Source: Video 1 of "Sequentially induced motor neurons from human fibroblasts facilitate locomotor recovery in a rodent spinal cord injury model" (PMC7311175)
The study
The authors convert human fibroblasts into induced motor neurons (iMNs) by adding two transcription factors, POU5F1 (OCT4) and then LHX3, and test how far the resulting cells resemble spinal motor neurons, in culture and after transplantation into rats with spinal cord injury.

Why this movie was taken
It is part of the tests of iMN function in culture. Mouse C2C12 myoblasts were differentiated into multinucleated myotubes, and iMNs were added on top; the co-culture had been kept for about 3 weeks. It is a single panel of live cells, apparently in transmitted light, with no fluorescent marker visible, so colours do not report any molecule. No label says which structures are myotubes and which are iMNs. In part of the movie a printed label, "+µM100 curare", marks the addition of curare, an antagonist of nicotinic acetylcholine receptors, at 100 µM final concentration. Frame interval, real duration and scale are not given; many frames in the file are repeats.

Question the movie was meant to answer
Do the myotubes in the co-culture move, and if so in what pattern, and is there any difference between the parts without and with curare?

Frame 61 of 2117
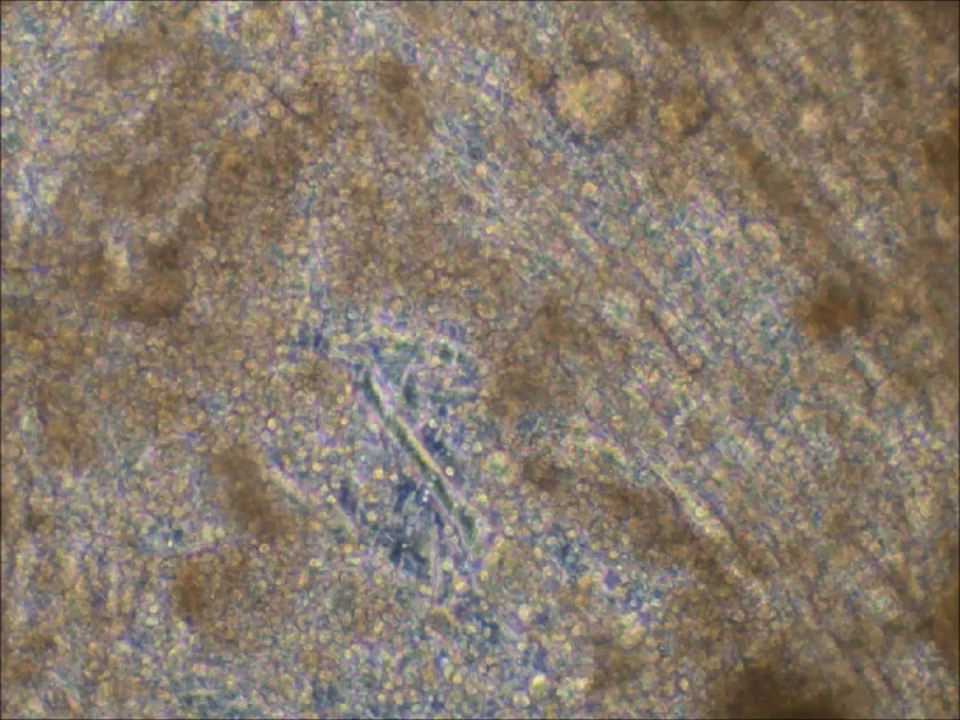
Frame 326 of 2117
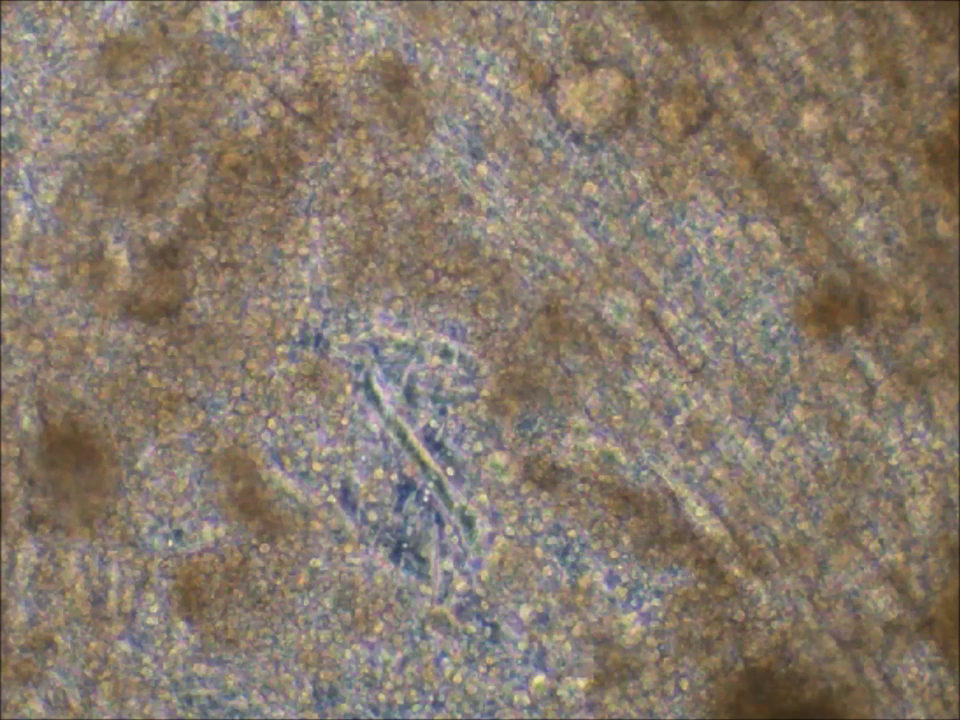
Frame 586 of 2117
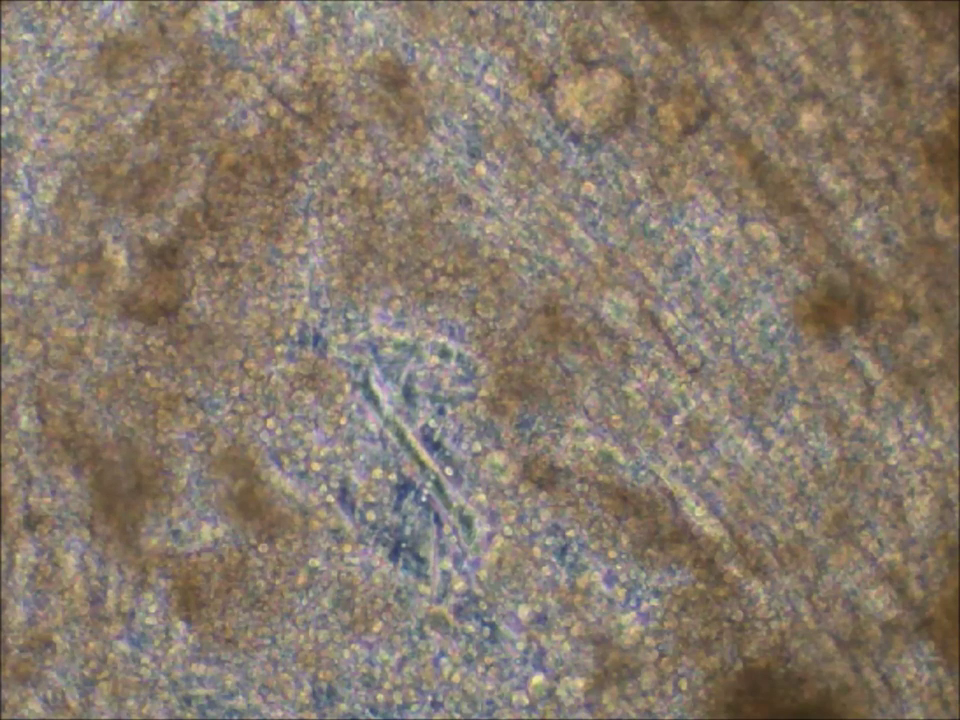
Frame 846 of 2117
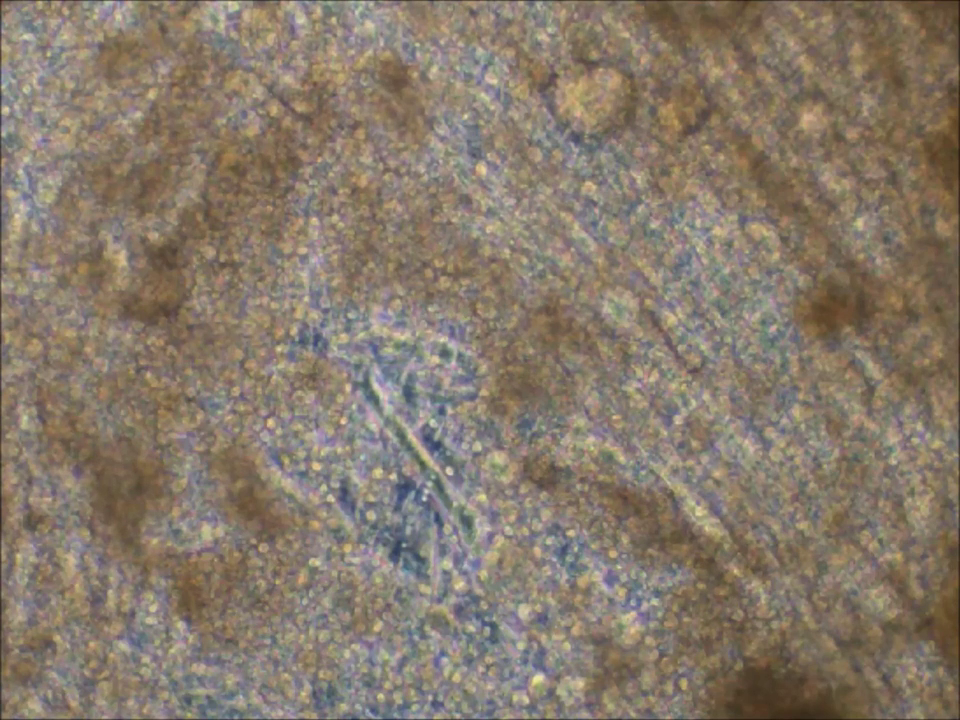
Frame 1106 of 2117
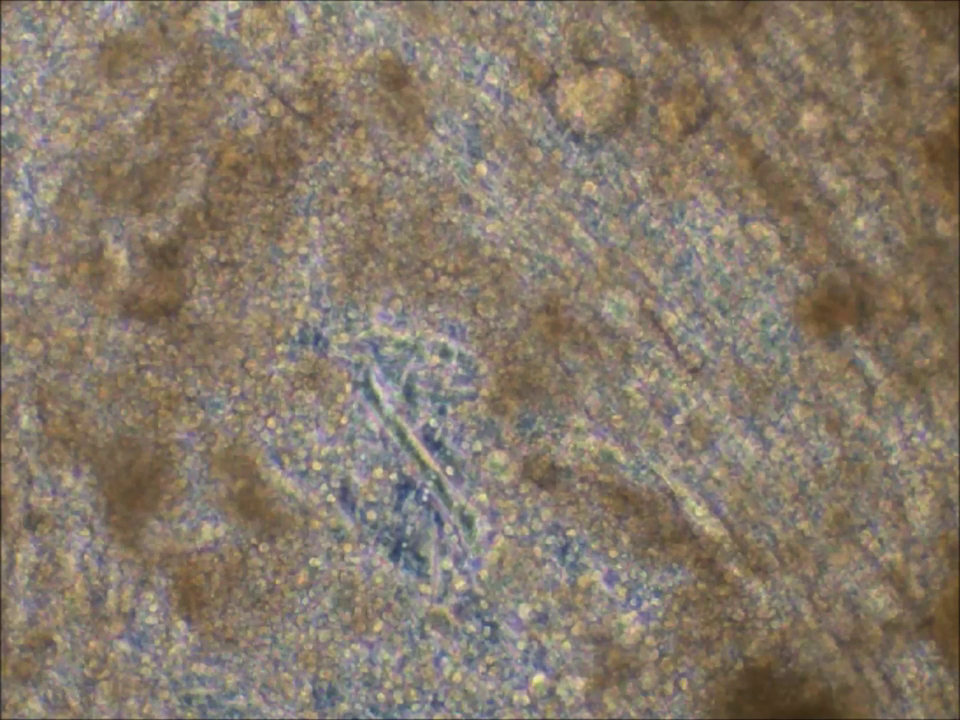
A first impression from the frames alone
Early twitches come in alternating short and long gaps, like paired beats with a near-constant cycle. The forward pulls logged near 65, 97, 157, 189, 249, 277, 341 and 377 are separated by about 32, 60, 32, 60, 28, 64 and 36 frames. The first pulls of successive pairs (65, 157, 249, 341) are about 92 frames apart. From 377 to 449 the alternation breaks down. Some late gaps (1009 to 1101 to 1189, about 92 and 88) are again close to one whole early cycle. My earlier notes called this simply irregular. One guess is a motor neuron firing doublets. Another is a pacemaker of about 31 frames whose every third beat fails to produce a twitch, with failures becoming commoner later, as in synaptic depression or conduction block. Several middle gaps (68 to 84) fit neither scheme well, and event times are only good to about 4 frames. The dark mass drifts steadily through this stretch, so a looped clip does not explain the repeat.

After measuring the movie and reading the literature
Early muscle twitches briefly alternate, but not reliably
Before curare, the muscle layer in this one dish makes irregular twitches of more than one shape, and the apparent short-long-short-long rhythm at the start depends on one weak, partial twitch and happens to line up with the video file's own refresh cycle, so it is not good evidence for paired nerve firing or a skipping pacemaker.

The claimed rhythm does not hold up well. It covers 7 of 20 intervals and depends on one of 21 twitches: the pull at 249-253 is about a quarter of full size and moves only the central patch. Without it the sequence reads 28, 62, 30, 88, 64, 40 and the alternation is gone (p=0.33). Also, 7 of 7 early twitches begin 2-8 frames after one of the file's 30-frame refreshes (p=0.0001; 0.035 after allowing for choice of window). The spacings of about 30, 60 and 90 frames are then multiples of the file's own cycle. This does not prove an artefact: refreshes in curare produce no motion, other movements in the same stretch appear mid-cycle, and later twitches fall elsewhere in the cycle. Native frames with timestamps would decide it; they are not available.

The twitches themselves are real. The patch moves about 1.6 px in a full twitch, at the times listed, and the intervals are reproduced. Taken at face value the early alternation is mildly unusual (p 0.02-0.03 after searching windows). No pull fills any of the three predicted missing beats, and the clock does not continue later. In the curare section the tracker finds no twitch of these shapes, and it does recover shifts injected into a curare frame.

The reader's single trace hides different shapes of movement. From frame 353 a second pattern pulls the upper left the other way; 11 of its 12 events share a shape. A third occurs once, at 233. The second is partly the first reversed, so recoil of the sheet is possible, and its timing relative to the first shows neither coupling nor independence. Calling these separate myotubes or motor units is inference. The best reading is an irregular, slowing train of pulls on one connected sheet with a short run that looks ordered (about 0.6). Motor neuron doublets, with intervals below 10 ms, are unlikely at this spacing, though real time is unknown and no neuron was recorded.

The second pattern's gaps fall near 58 frames or twice that, a somewhat better candidate for skipped beats, but it was found after looking, in one field, and weakens as weaker events are dropped.

The paper calls the contractions rhythmic and curare-sensitive; the passages and figures checked give no intervals. Irregular, nicotinic-dependent twitching in nerve-muscle culture is known, and that study saw medium addition alone stop contractions, so a vehicle control would matter. No second culture movie exists.

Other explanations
1. File artefact shaping the early timing (about 0.2). For: 30-frame keyframes; 7 of 7 early onsets 2-8 frames after one, window-corrected p=0.035; repeated source frames can clip brief twitches. Against: keyframes in curare give no motion; in the same early stretch the C event at 233 and the B event at 353 appear mid-cycle (about 20 frames after a keyframe), so motion is not shown only at refreshes; the last 13 A onsets sit at other phases; interval-shuffled p=0.06. The test needed, native frames with timestamps, cannot be run.
2. Two interleaved sources each near 90 frames (about 0.1). For: first-of-pair scores 0.48, 0.65, 0.23, 0.37 against 0.81, 0.81, 0.86, 0.52; second events share one shape (0.95). Against: first events share no shape of their own (0.70 among themselves, 0.83 with second events).
3. Failing pacemaker of about 31 frames (about 0.06). Against: p=0.085, R 0.29 over all events, 0 of 3 gaps with a weak pull.
4. Motor-neuron doublets (about 0.03). Classical doublets are under 10 ms (PMC4354388); 28-32 frames would be about 1 s if 30 frames/s were real time, which is unknown. No neuron is recorded.

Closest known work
Nearest: PMC7599749 (opened), spinal explant/human myotube co-culture: contraction frequency from video (about 1.2 Hz), synchronous and arrhythmic contractions, irregular spasms recovering from tubocurarine. Same: nerve-dependent, sometimes irregular twitching. Differs: other neurons, no interval-pattern analysis in the passages read. It also reports that medium addition stopped contractions in controls, a caution for an uncontrolled curare test. Left as new: only an interval and displacement description of one field.
PMC10730704 (opened): self-organising human NMJ cultures; curare blocks contraction and muscle calcium, not neuronal firing.
PMC3953473 (opened): ES motor neuron/muscle co-culture; endplate potentials largely action-potential driven, abolished by 50 uM dTC.
PMC12108711 (opened): C2C12/NG108-15 co-culture; time between contraction peaks by kymograph; close method.
PMC7349825 (opened): innervated iPSC fibres; contractions blocked by bungarotoxin and TTX.
PMC4354388 (opened): motor neuron doublets under 10 ms; different timescale.

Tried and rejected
Frame difference as twitch detector: dominated by 30-frame keyframe pulses. Native frame cadence from repeats: no clear period. Sorting early pairs into two clean spatial sources: no. B as trigger for A, or A as trigger for B: null. Weak pulls in the gaps: none. My first report said keyframes were not a concern from the pooled test alone; the early-only test reverses that for the first 7 onsets. A print-out that failed with an indexing error was not used.

